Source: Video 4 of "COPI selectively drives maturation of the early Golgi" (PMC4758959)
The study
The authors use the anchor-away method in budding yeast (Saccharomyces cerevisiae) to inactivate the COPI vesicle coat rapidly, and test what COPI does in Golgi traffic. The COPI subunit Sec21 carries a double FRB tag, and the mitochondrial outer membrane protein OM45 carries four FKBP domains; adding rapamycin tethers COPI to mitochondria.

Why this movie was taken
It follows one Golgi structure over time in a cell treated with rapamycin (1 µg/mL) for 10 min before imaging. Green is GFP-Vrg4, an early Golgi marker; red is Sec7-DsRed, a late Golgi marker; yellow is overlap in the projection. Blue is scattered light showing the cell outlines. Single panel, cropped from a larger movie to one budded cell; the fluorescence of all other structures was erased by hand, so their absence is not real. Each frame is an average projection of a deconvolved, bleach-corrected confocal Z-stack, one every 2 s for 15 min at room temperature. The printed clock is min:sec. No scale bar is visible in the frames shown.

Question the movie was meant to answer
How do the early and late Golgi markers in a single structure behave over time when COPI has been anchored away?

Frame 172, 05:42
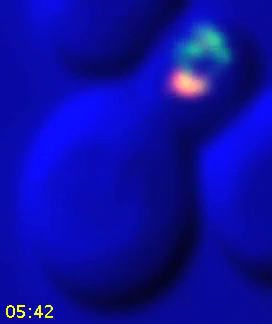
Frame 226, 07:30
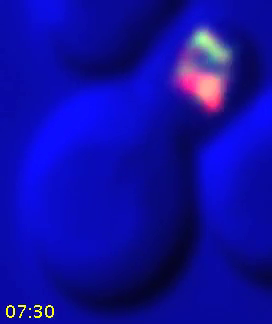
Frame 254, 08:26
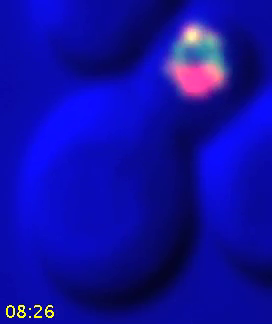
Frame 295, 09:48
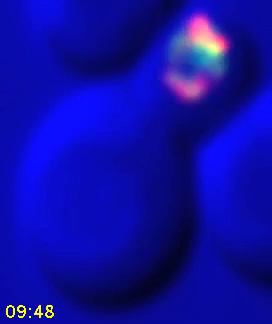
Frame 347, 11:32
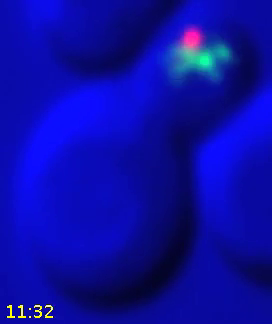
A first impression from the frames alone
Sec7 repeatedly falls and recovers on a structure that never loses Vrg4, with a spacing that suggests an oscillator. Seen: Sec7 is undetectable from about 04:28 to 05:00, peaks near 09:00, is nearly lost from 11:45 to 12:38, and rises again to 14:58. Vrg4 is present throughout. Known: normal maturation is one-way, so a cisterna that has released Sec7 should not revert to an early state and be used again. Inference: Sec7/Arf1 positive feedback plus a delayed shut-off could form a relaxation oscillator that keeps running when early membrane is not cleared. The lows are roughly seven and a half minutes apart and the two visible high phases about seven minutes apart. Amplitudes are very unequal (the third phase reaches about a third of the second so far), and two cycles cannot establish a period.

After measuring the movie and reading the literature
Late Golgi marker leaves and returns repeatedly
When the COPI coat is removed from yeast Golgi membranes, an early marker stays put while a late marker comes and goes (seen in 4 of 4 structures that the authors isolated), but this is the source paper's own result and one interval from one structure cannot show a clock.

The test that the oscillator idea needs, many Sec7 intervals from long recordings, cannot be run here. One structure gives one low-to-low interval.

What is seen is real. In a normal cisterna Vrg4 comes and goes, then Sec7 comes and goes once. In Video 4, with COPI anchored, Sec7 falls to background at 04:28-04:58, reaches its largest value near 09:00, falls to about 9% of that between 11:44 and 12:38, and recovers to about 30%; Vrg4 stays. The second loss is incomplete. Editing did not make this: the unedited Video 3 trace matches, no frames repeat, and the rest of the field does not dim at the first low.

The behaviour recurs in 4 of 4 structures that the authors isolated: two followed with Sec7 (Videos 4 and 5) and two with Kex2 (Video 9). Two of two cisternae with working COPI made a single handover (Video 8). These are chosen examples, not a sample of all structures.

The timing speaks against a shared period. The single interval is 7.6-8.1 min, but Kex2 returns after about 1.6-4 min, and dark times run from half a minute to over two minutes. Kex2 is a different reporter, so a noisy Sec7 rhythm is not excluded. Nor does the structure act as one unit: in the second high the lower end fills first and the upper end outlasts it, however the image is split, and the losses and gains do not balance as rotation would require. Both ends do go dark together at 04:30.

One new measurement weakens a purely local recruitment reading. At frame 151, just as Sec7 returns at the neck-facing end, the unedited movie shows a small red body in the bud neck, erased from Video 4 and gone in the next frame. It carries at most 1.5% of the later peak, and almost no detached bodies appear in the other transitions, so it could seed the rise but not supply it. It may also be chance. The authors say they cannot tell fusion from other carriers.

The source paper reports the finding as a main result, with the same durations, the same trace in Fig 9A and a repeating scheme in Fig 12A. A COPI degradation study did not see the cycling. Sec7-Arf1 feedback is known from reading; this movie does not test it. Verdict: observation confirmed and already published; period and mechanism not established.

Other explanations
1) Single relaxation oscillator with a set period near 7.5 min, about 8%. For: two comparable spacings in one structure; Sec7-Arf1 feedback is known (reading). Against: n = 1 low-to-low interval; unequal highs; in Video 9 Kex2 returns after about 1.6-2 min in both structures and then about 4 min in one; Video 5 stays dark about 2.2 min against about 0.5 min here; domains out of step. A noisy or excitable feedback switch is not excluded. 2) Delivery and removal by carriers or docking, about 20%, raised after new checks. For: at frame 151, when Sec7 first returns at the neck-facing pole, unedited Video 3 shows a small red-only body between the mother's Golgi and the structure, erased in Video 4 and gone next frame; structure red then reads 18,000, 49,000, 13,000, 41,000 in frames 151-154; the authors cannot tell fusion from other carriers. Against: it holds only 1.2-1.5% of the later peak; an all-frame search found detached red bodies in 2 of 28 frames of fall 1, at most 2 of 63 of rise 2, 0 of 71 of fall 2 and 0 of 61 of rise 3. Bodies touching the structure, or hidden by projection, would be missed. 3) Several cisternae clustered below resolution, each maturing once, about 15%, overlapping the best explanation. For: irregular compartments in Fig 8B; several red spots. Against: Vrg4 persists while both domains go dark together at 04:30. 4) Artefact, about 2%.

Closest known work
Nearest: PMC4758959 (source; opened) has the same observation, movie and plot, and a repeated-cycling model. Left as new: only the idea of a timed oscillator, untested, and the out-of-step domains in one structure. PMC5047698 (opened, passages): COPI degradation gives mixed cisternae that kept their signals and did not show repeated loss and gain, so it disagrees on generality; it also notes early and late markers segregate within maturing cisternae. PMC12458367 (opened, passages): partial COPI anchoring lengthens Vrg4 residence from 94 to 140 s, Kex2 unchanged; single-pass kinetics. PMC6691344 (opened, passages): switch-like transitions and a Golgi logic circuit. PMC10690275 (opened, passages): Sec7 positive feedback, and waves in related GEF systems. No Golgi Sec7/Arf1 oscillator paper turned up; the search covers titles and abstracts only.

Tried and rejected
Erasing artefact (r = 0.9996). Repeated frames (none). Global bleaching or focus loss (rest of field steady at 04:30; it falls about 10% by 11:45, far less than the structure's loss). Large-body docking (all-frame search; the same threshold finds about 2 red bodies per frame in the mother, a positive control). Whole-structure rotation (thirds and second split). Not rejected: small carriers (the frame-151 body). First traces of Video 5 carried clock text; redone in a check. Not run: tracking other unedited structures in Video 3, 3D tracking (only projections exist). A check stopped on memory before its last test, which was rerun in a check.

